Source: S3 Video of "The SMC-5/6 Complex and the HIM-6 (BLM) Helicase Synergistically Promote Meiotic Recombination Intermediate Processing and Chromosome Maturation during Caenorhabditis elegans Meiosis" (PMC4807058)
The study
The authors use worms mutant for smc-5 or smc-6, for him-6 (the Bloom helicase ortholog), or for both, to ask what these proteins do in meiotic recombination, chromosome structure and chromosome segregation.

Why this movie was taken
It is one of four live recordings of meiosis I and II, one per genotype (wild type, him-6, smc-5, and the double mutant). This one is the smc-5(ok2421) single mutant. A single embryo, dissected from the mother and mounted on an agarose pad, was filmed by widefield fluorescence microscopy. The only channel, in grey, is GFP-tagged histone (H2B; labelled GFP-HIS), which marks chromosomes. Single panel. The printed clock runs from 0'00" to 36'30" over about 74 distinct frames, so about 30 s apart if evenly spaced; the methods say images were captured every 10 s. No scale bar is seen in the frames supplied.

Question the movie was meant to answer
How do the chromosomes behave and separate during the two meiotic divisions when smc-5 is mutated?

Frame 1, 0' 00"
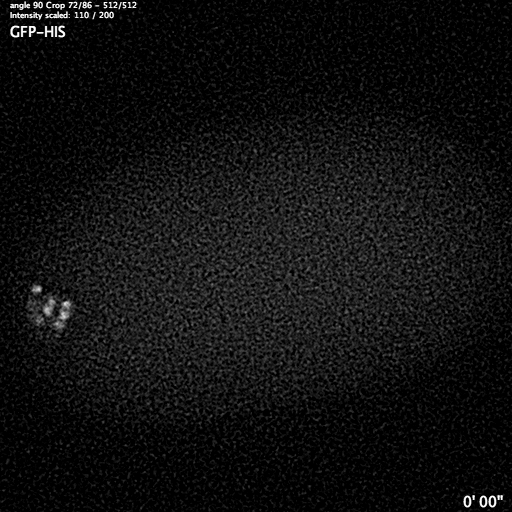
This is a newly fertilized C. elegans egg finishing female meiosis, and its chromosomes sit in a small cluster at one end, where the meiotic spindle normally docks against the cortex. GFP-H2B is bound into their chromatin, while the faint haze filling the egg is probably unincorporated histone plus autofluorescence. The spindle is unlabelled, so its state must be inferred from the chromosomes.

In wild type, six bivalents, each a homolog pair joined by a crossover, align on a spindle without centrosomes. Homologs separate in meiosis I and sister chromatids in meiosis II, with one set discarded into a polar body each time. Separation requires cohesin to be cut and every DNA linkage to be resolved. SMC-5/6 is a cohesin-related complex implicated in processing recombination intermediates and organizing chromosomes, so the test is whether chromosomes lacking SMC-5 part cleanly or stay tied together by chromatin.

The chromosomes are condensed but not in a tidy plate: several compact bodies are distinct, one lies apart at the cluster's edge, and others are dim, probably at another depth. With no two separating sets visible, this is most likely prometaphase or early metaphase I. The bodies overlap too much to count bivalents, and this loose arrangement cannot yet be called a mutant defect.

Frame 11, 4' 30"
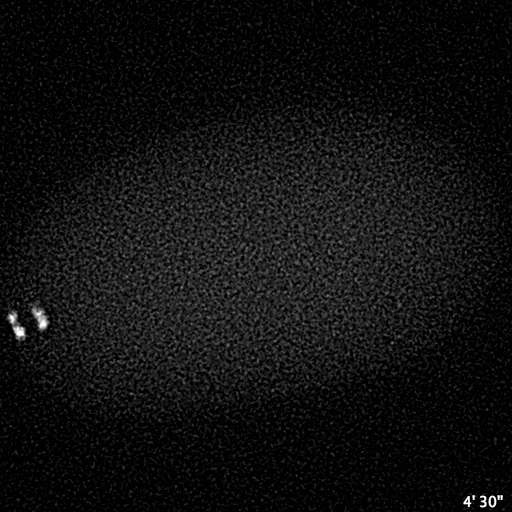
The egg has gone from aligning its bivalents into anaphase, most likely of meiosis I, which supports the earlier prometaphase reading. From 1' 30" to 2' 00" about five or six bodies, several of them two-lobed with roughly parallel long axes, are still separate, as expected if bivalents are lining up on a spindle. Only in the next 30 seconds do they close into a tight ring around a dark centre and shift closer to the cortex. In wild type, the spindle shortens and turns end-on to the cortex around this time, and the same probably happens here, though the spindle is unlabelled.

The ring at 2' 30" to 3' 00" could be a metaphase arrangement seen partly end-on, or homologs already parting as two facing arcs. By 3' 30" it is resolving into two sets, and at 4' 30" these form two compact, parallel groups, one facing the cortex and the other facing the egg interior. Separase has probably cut the cohesin that holds homologs together, letting the spindle, including microtubules between the sets (known to push in this oocyte, PMC5684144), move them apart.

No chromatin bridge is visible between the sets, so losing SMC-5 has not blocked the start of bulk separation. A thin DNA thread carrying little histone could still escape detection, and overlap leaves the bivalent count approximate.

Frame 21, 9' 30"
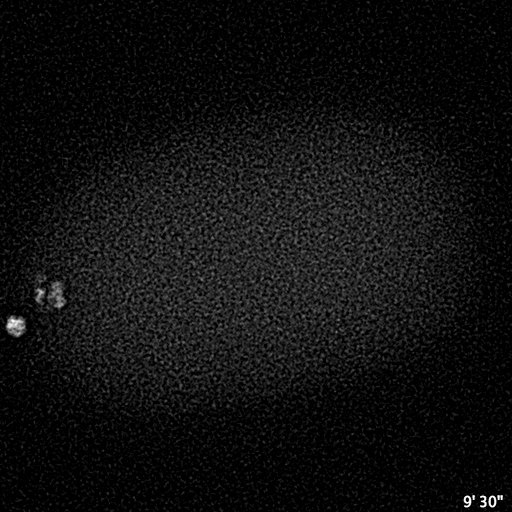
The egg has finished separating homologs and is probably organizing its retained chromosomes for meiosis II. By 7' 00" the two sets are well apart, the inner one having moved inward while the outer one stays at the egg's edge. The outer set later rounds into a compact ball, probably the first polar body's chromatin, although no membrane is labelled to prove extrusion. It dims at 6' 00" and then recovers, so that was focus rather than lost DNA.

The inner set stays condensed, as expected because oocytes go from meiosis I to II without rebuilding an interphase nucleus. It is compact until 8' 00", opens into an oblique row by 8' 30", and at 9' 30" forms two unequal groups. A new spindle is probably capturing and turning the chromosomes in prometaphase II; early anaphase II is possible but seems premature.

No lasting bridge is visible between the meiosis I products, so any remaining SMC-5-dependent linkages have not prevented bulk homolog separation.

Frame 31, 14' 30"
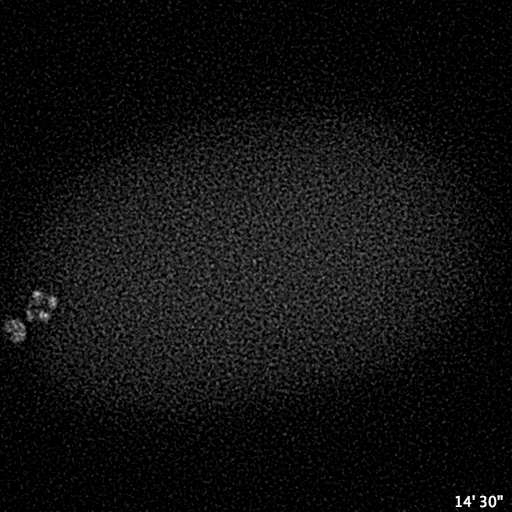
The egg has probably held its chromosomes at metaphase II and is now reaching the start of sister separation. The two groups at 9' 30" do not keep separating: by 11' 00" the retained chromosomes form a short row of about three clumps, most of them two-lobed, which holds to 13' 00" while tilting. This rules against early anaphase at 9' 30". In the companion him-6 recording, a similar row of two-lobed bodies is stable for minutes and its lobes then part directly, so the row here is more likely an aligned plate seen from the side than scattered prometaphase chromosomes. Each body should be one or more sister pairs held by remaining cohesin on the unlabelled spindle.

After 13' 00" the row swings and loosens, and by 14' 30" at least four compact bodies surround a dark centre, closer to the first polar body's chromatin. This could be sisters beginning to part as two facing arcs, as at the start of anaphase I, or a metaphase ring seen partly end-on as the spindle rotates. Two stably separated sets are not yet visible.

The polar body chromatin fades and returns with focus. No chromatin bridge links it to the retained set, and overlap prevents a count. Completing sister separation is the next test of lost SMC-5.

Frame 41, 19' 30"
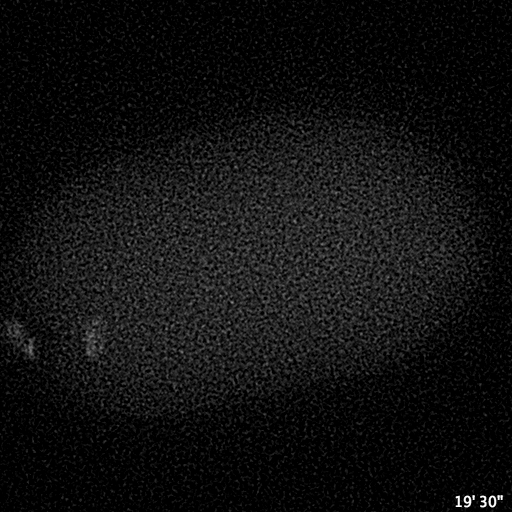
The egg has gone through anaphase II, separating its sister chromatids. Within 30 seconds, by 15' 00", the ring at 14' 30" is replaced by two compact, parallel sets: one against the first polar body's chromatin, the other facing the egg interior. Separase has probably cut the remaining cohesin between sisters, and so quick a change fits a ring that was already at or very near anaphase onset.

The gap then grows about threefold by 19' 30", mainly after 16' 00", as the inner set moves inward while the outer stays near the cortex. Spindle elongation, with microtubules pushing between the sets, probably drives this. The outer set is the presumed second polar body chromatin, though extrusion cannot be seen.

The retained set broadens from 18' 30", perhaps beginning to decondense toward a maternal pronucleus, but all three chromatin masses dim by 19' 30", so defocus contributes. No chromatin bridge is visible while the sets are sharp, so losing SMC-5 has not prevented bulk sister separation here; fine threads or miscounted chromosomes could still be missed.

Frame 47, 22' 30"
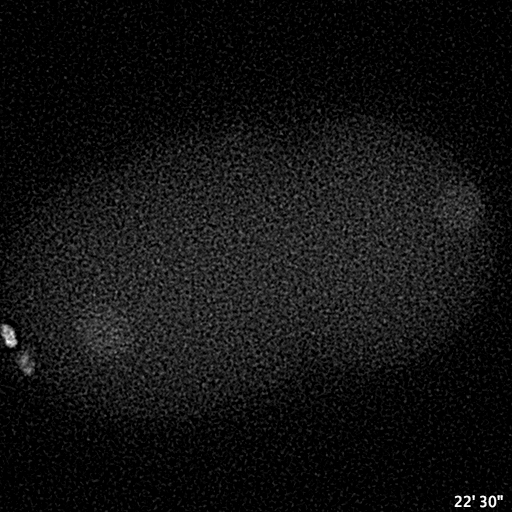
The egg has left meiosis and is building its pronuclei. The retained maternal set spreads from a compact mass into a rounded, faint haze by 20' 30" and keeps enlarging to 22' 30". The polar body chromatin is sharp again from 20' 00", so this is mostly real decondensation rather than the defocus considered earlier. Falling CDK activity probably lets a nuclear envelope re-form and import proteins, swelling the nucleus and diluting its GFP-H2B signal.

A similar round nucleus, hinted at by 20' 30", is clear at the opposite end by 22' 30". It is almost certainly the sperm pronucleus, loading maternal GFP-H2B as its chromatin expands, though focus may affect when it appears.

The egg's outline, smooth through meiosis, also starts to indent from about 20' 00", with shallow dips on both sides settling near mid-length by 22' 30". The actomyosin cortex is probably becoming contractile as polarization begins.

The two presumed polar body masses stay condensed at the cortex, consistent with both having been discarded. No chromatin bridge ties them to the maternal pronucleus, so this smc-5 egg completes meiotic exit without a visible link, although finer DNA damage or missegregation would not show here.

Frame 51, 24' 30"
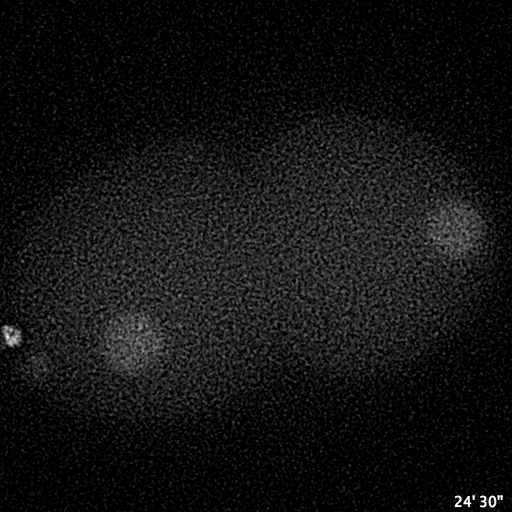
The egg is filling both pronuclei with histone and has probably begun polarizing. Both become larger, rounder and brighter by 24' 30", so GFP-H2B import through the rebuilt envelopes now probably outpaces dilution by swelling. Replication, which typically occurs at this stage, would create demand for new histone. Focus could contribute, but both pronuclei brighten at opposite ends while the first polar body stays sharp.

The maternal pronucleus shifts slightly inward, while the sperm pronucleus slides a little along its end of the egg; directed migration toward each other is not yet clear. The indentations already present at 22' 30" deepen into a shallow waist near mid-length, probably the pseudocleavage furrow produced as actomyosin contracts toward the anterior.

The presumed second polar body fades by 23' 00" and stays diffuse, qualifying the earlier note that both remained condensed: it may be decondensing, although a move out of focus is possible. No bridge or extra nucleus is visible, so this smc-5 egg still shows no gross segregation failure.

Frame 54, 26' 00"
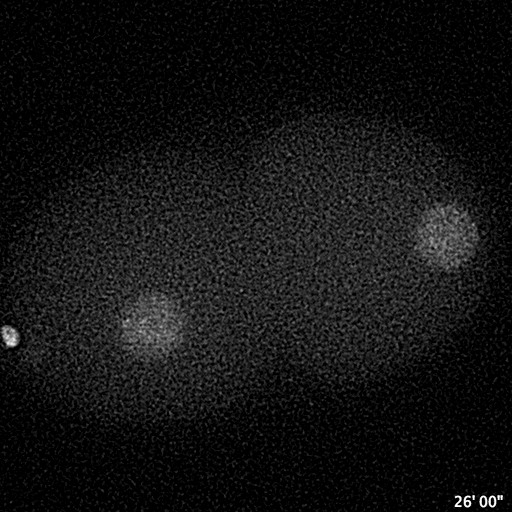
The egg has begun bringing its two pronuclei together. The maternal pronucleus barely moves until 25' 00", then travels inward toward the sperm pronucleus, which leaves its end of the egg more slowly. By 26' 00" the distance between them has shrunk by roughly a tenth. In wild type, microtubules from the sperm centrosomes reach the maternal pronucleus, and dynein on its envelope walks along them. Cytoplasmic flow driven by cortical contraction adds slow movement at first, so the same forces are probably starting here. The waist persists, consistent with pseudocleavage.

Both pronuclei keep brightening by a similar amount, about a third above the cytoplasm, suggesting continued histone import into both genomes, though the sperm pronucleus's sharper edge means focus contributes there. Their chromatin remains diffuse, with no condensed mitotic chromosomes yet.

The presumed second polar body reappears as a smaller, sharper spot at 25' 30" and is nearly lost again by 26' 00", so focus or movement now explains its earlier fading better than decondensation. No extra nucleus is visible, but subtle missegregation would be hidden.

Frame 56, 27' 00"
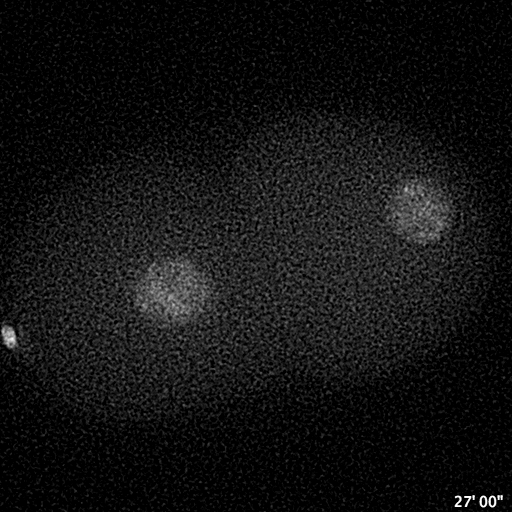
The egg is drawing its pronuclei together faster, shrinking the distance between them by about a sixth in this minute, mostly after 26' 30". The sperm pronucleus moves steadily, while the maternal one advances little at first and then speeds up, so the two cover similar distances overall. In wild type the maternal pronucleus shifts from slow drift to fast travel once dynein on its envelope engages microtubules from the sperm centrosomes; that capture is probably beginning here, although neither is labelled. Both pronuclei also shift toward the same side of the egg while the first polar body stays put, so cytoplasmic flow may contribute, and whole-egg drift is unlikely.

The maternal pronucleus looks larger and somewhat brighter, consistent with continued import and swelling, though focus could add to this. Chromatin in both remains diffuse, without mitotic condensation. The pseudocleavage waist persists and is now deeper on one side than the other, and no extra nucleus or chromatin link appears, so this smc-5 egg still supports ordinary pronuclear migration.

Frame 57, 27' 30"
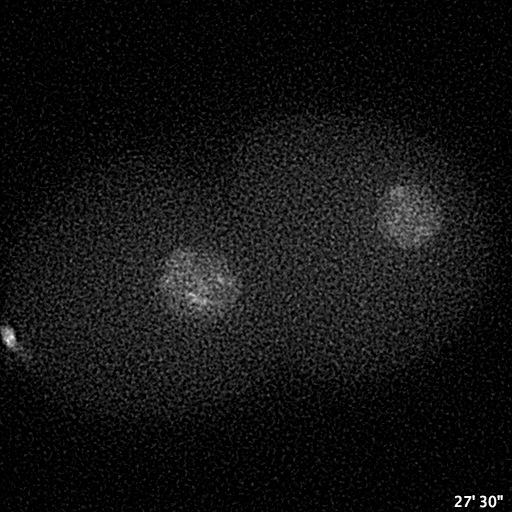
The maternal pronucleus keeps up the fast travel it began after 26' 30", again covering more than a third of its own diameter in 30 seconds, while the sperm pronucleus moves less than half as far. The distance between them shrinks by about 15 percent, nearly as much as in the whole previous minute, whose first half was slow. The maternal speed is no higher than in the last half-minute, but its path now points more directly at the sperm pronucleus, and most of the approach is its own. This directed asymmetry fits capture: dynein anchored on the maternal envelope is probably carrying that pronucleus along microtubules toward the sperm centrosomes. Cytoplasmic flow may still contribute, and neither motor nor microtubules are labelled.

The maternal chromatin also looks less even, with a few brighter streaks along one side where it was a smooth haze. This could be the first condensation of prophase, which in wild type begins before the pronuclei meet, but a focus shift or noise could produce it in a single frame. The sperm pronucleus remains diffuse. Neither pronucleus trails visible chromatin or leaves a fragment behind.

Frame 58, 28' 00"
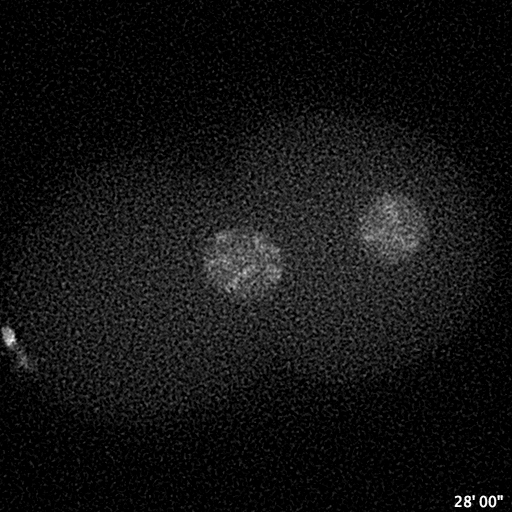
The maternal pronucleus is accelerating toward the sperm pronucleus, covering about 70 percent of its own diameter in 30 seconds, compared with just over a third in the previous interval. The sperm pronucleus moves less than half as far, and the distance between their centres falls by roughly 30 percent, leaving about one pronuclear width between their edges. This asymmetric speeding up fits dynein capture: as the maternal envelope nears the sperm centrosomes, more of its motors probably engage the denser microtubules there.

The maternal chromatin is now patchy across the whole nucleus, with brighter clumps and streaks in the interior and near the rim. Because the unevenness persists and spreads, early prophase condensation is more likely than it was from one frame, while the sperm chromatin remains more even.

Beside the first polar body a faint elongated mass becomes clearer, probably second polar body chromatin returning to focus. No visible chromatin connects it to the maternal pronucleus.

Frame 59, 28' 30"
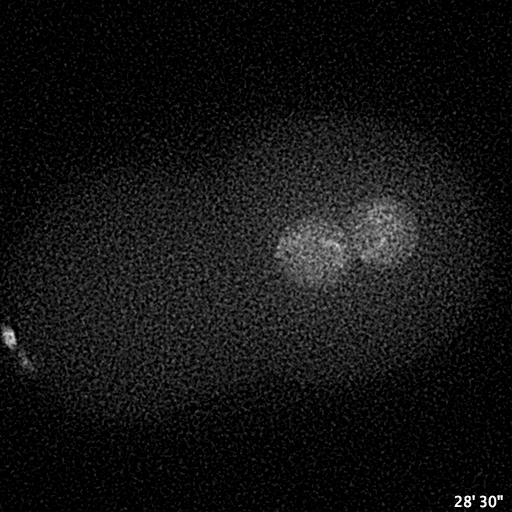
The egg has brought its two pronuclei together: they now lie side by side, with only a narrow dim seam between their chromatin. The maternal pronucleus makes its fastest run yet, nearly its own diameter in 30 seconds, while the sperm pronucleus moves only about a sixth as far, and the distance between their centres halves. This late acceleration further supports dynein pulling the maternal envelope along microtubules toward the sperm centrosomes. They meet in the sperm-derived, presumptive posterior half, as in wild type. Touching is not fusion: in wild type the envelopes stay separate until mitosis, and the seam fits that, though no membrane is labelled.

The maternal chromatin keeps a bright streak near the contact but looks smoother elsewhere, while the sperm chromatin becomes slightly patchier. Prophase condensation remains likely, but focus clearly affects how strong it appears. No chromatin trails behind the maternal pronucleus, so losing SMC-5 has not visibly impeded its migration.

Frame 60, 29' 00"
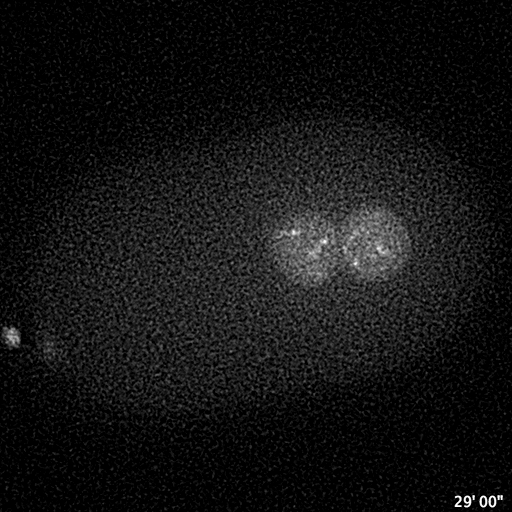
The egg has stopped its maternal pronucleus's fast run, relaxed its cortex, and begun visibly condensing chromatin in both pronuclei. The maternal pronucleus barely moves, while the sperm pronucleus shifts about a fifth of its diameter toward it and swings slightly around it, so the pair presses closer and turns by roughly 10 degrees. With contact made, dynein pulling has probably run out of distance to close. In wild type the joined pair then centres and rotates to orient the first spindle; this small turn could be the start, but one interval cannot show that.

The waist, still deep at 28' 30", largely flattens in this half-minute, as the pseudocleavage furrow does in wild type when it regresses. As it flattens, the egg's anterior surface starts to draw away from the first polar body, and the presumed second polar body shifts inward with that surface. The cell is probably rounding up as cortical contraction changes.

Both pronuclei now hold a few compact bright foci within the haze, including the sperm pronucleus, which had looked more even. Rising CDK activity and condensin probably drive this prophase compaction, though the second polar body also blurs, so a focus change may contribute. The foci are too few to count chromosomes, and the narrow seam still separates the two genomes.

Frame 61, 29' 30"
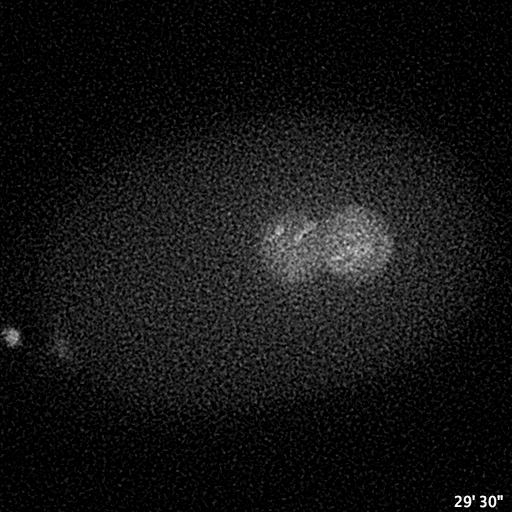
The egg has begun moving its joined pronuclei toward its middle. Both shift about a quarter of a pronuclear diameter toward the polar-body end, while the first polar body stays put, so this is not whole-egg drift. The maternal pronucleus therefore reverses direction, and the sperm pronucleus keeps going the way it was. In wild type this is centration: dynein pulls on microtubules from the sperm centrosomes, which flank the pair, and carries both nuclei forward as one unit. The same probably happens here, though none of this machinery is labelled.

The small turn seen by 29' 00" does not continue, so it probably reflected the pronuclei settling against each other rather than the start of spindle-orienting rotation.

The maternal chromatin keeps a clump and a short streak, but the sharp foci soften and the sperm chromatin looks smoother again. Focus or chromosome movement probably explains this, since condensation should not reverse. The seam blurs, yet two rounded outlines remain, giving no evidence of fusion.

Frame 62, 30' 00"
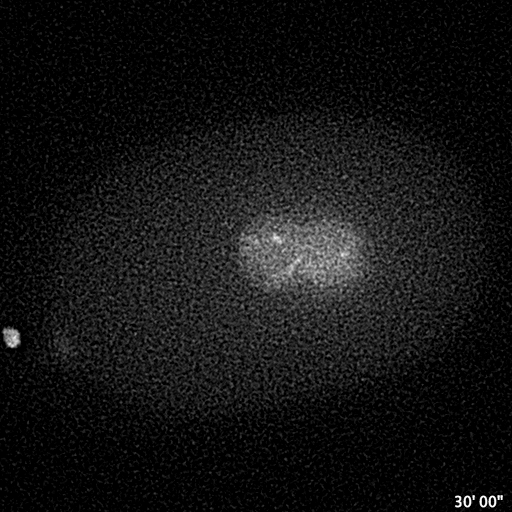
The egg is carrying its joined pronuclei further toward its middle, and faster. The pair moves about a third of a pronuclear diameter toward the polar-body end, compared with a quarter in the last interval, while the first polar body stays put. This second step in the same direction strengthens the centration reading: dynein is probably still pulling on unlabelled microtubules from the sperm centrosomes. The pair's axis barely turns, so spindle-orienting rotation is still not evident.

The dim seam is no longer clear, and the two genomes form one oblong mass. The pronuclei have probably pressed flatter together or partly overlap along the line of view. The first polar body sharpens while the pronuclear edges soften, so focus has changed, and this is not evidence of fusion or envelope breakdown.

A compact focus in the maternal chromatin and an oblique streak near the contact fit continuing prophase condensation, but most chromatin remains hazy, with no countable chromosomes.

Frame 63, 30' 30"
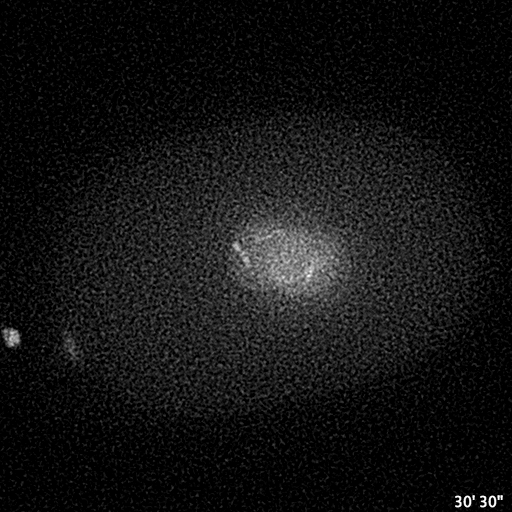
The egg is still centering its joined pronuclei, more slowly, while their chromatin probably continues condensing. The pair's middle moves roughly a fifth to a quarter of a pronuclear diameter toward the polar-body end, down from a third, and the first polar body stays put. The sperm-side edge advances more than the maternal leading edge, so the pair becomes shorter and its axis tilts slightly. The pronuclei may be overlapping along the line of view as the pair turns in depth, or pressing flatter; blurred edges make this too weak to call spindle-orienting rotation.

A short, beaded rod now stands out at the maternal pronucleus's leading rim, with a fine curved line nearby and a few foci near the sperm side. These are probably prophase chromosomes lying against the nuclear envelope, which fits compaction by condensin. The rod touches the haze, so it is not evidence of a lost fragment. The second polar body also sharpens, so a focus change probably helps reveal it.

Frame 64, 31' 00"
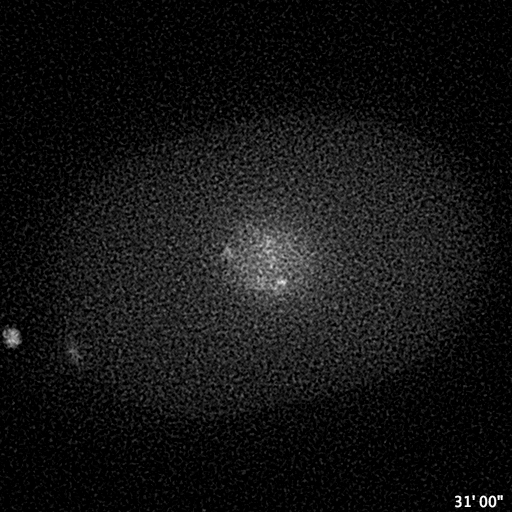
The egg has brought its joined pronuclei to about its middle, and the pair is probably starting to rotate. The pair's centre moves about a third of a pronuclear diameter toward the polar-body end, regaining the speed lost in the last interval. The sperm-side edge advances far more than the maternal one, so the oblong mass becomes nearly round. In wild type the pronuclear pair turns by about 90 degrees as dynein aligns the sperm centrosomes with the long axis. A turn partly in depth, stacking the pronuclei along the line of view, would explain the rounding. The line from the maternal rim patch to the sperm-side focus also steepens, if these are the same chromosomes, so rotation is now better supported than at 30' 30".

The beaded rod blurs to a faint patch while the sperm-side focus sharpens, as chromosomes would if turning through focus. The haze also dims; envelope breakdown releasing free GFP-H2B could contribute, but defocus is as likely.

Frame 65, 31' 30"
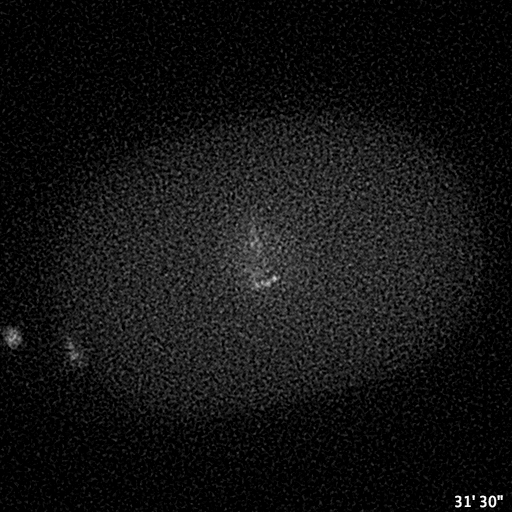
The egg has probably broken down its pronuclear envelopes and entered prometaphase of the first mitosis. The round haze that filled the joined pronuclei almost vanishes within 30 seconds, leaving condensed chromatin behind. Rising CDK activity opens nuclear pores and loosens the envelope, so unbound GFP-H2B probably escapes and is diluted in the much larger cytoplasm, while histone in chromosomes stays put. Defocus alone fits poorly, because the chromosomes sharpen and the polar bodies stay visible. The dimming at 31' 00" was therefore probably the start of this leakage.

The chromosomes form a bright, curved, beaded row and a fainter, looser group, probably partly out of focus. These may be the two parental genomes, still apart, but their origins cannot be assigned. They lie roughly across the egg's long axis, as expected if rotation has brought the unlabelled centrosomes onto that axis, which supports the earlier rotation reading. Microtubules can now reach the chromosomes, but no full metaphase plate is visible and chromosomes cannot be counted.

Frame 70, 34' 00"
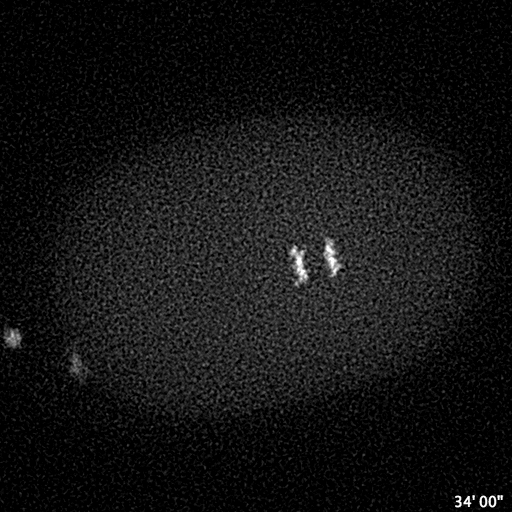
The egg has assembled its first mitotic metaphase plate and separated the sister chromatids, starting the asymmetric first division. The two loose groups gather into an incomplete row by 32' 00", with one compact body apart on the polar-body side. That body is probably a late-aligning chromosome, and it has joined the plate or left focus by 33' 00", when a tight plate stands across the long axis. This supports completed spindle rotation.

The plate stays near mid-egg until 33' 00", then shifts toward the presumptive posterior by about 5 percent of egg length before anaphase, and the chromosomes continue that way as they part. In wild type, stronger posterior cortical pulling by dynein, recruited through GPR-1/2 and LIN-5, drives this shift.

By 34' 00" two parallel sets have separated, probably after separase cut cohesin; their bar-like shape fits holocentric chromosomes, pulled along their length. No bridge or lagging chromosome is visible, so losing SMC-5 has not blocked bulk mitotic separation here, though fine threads could be missed.

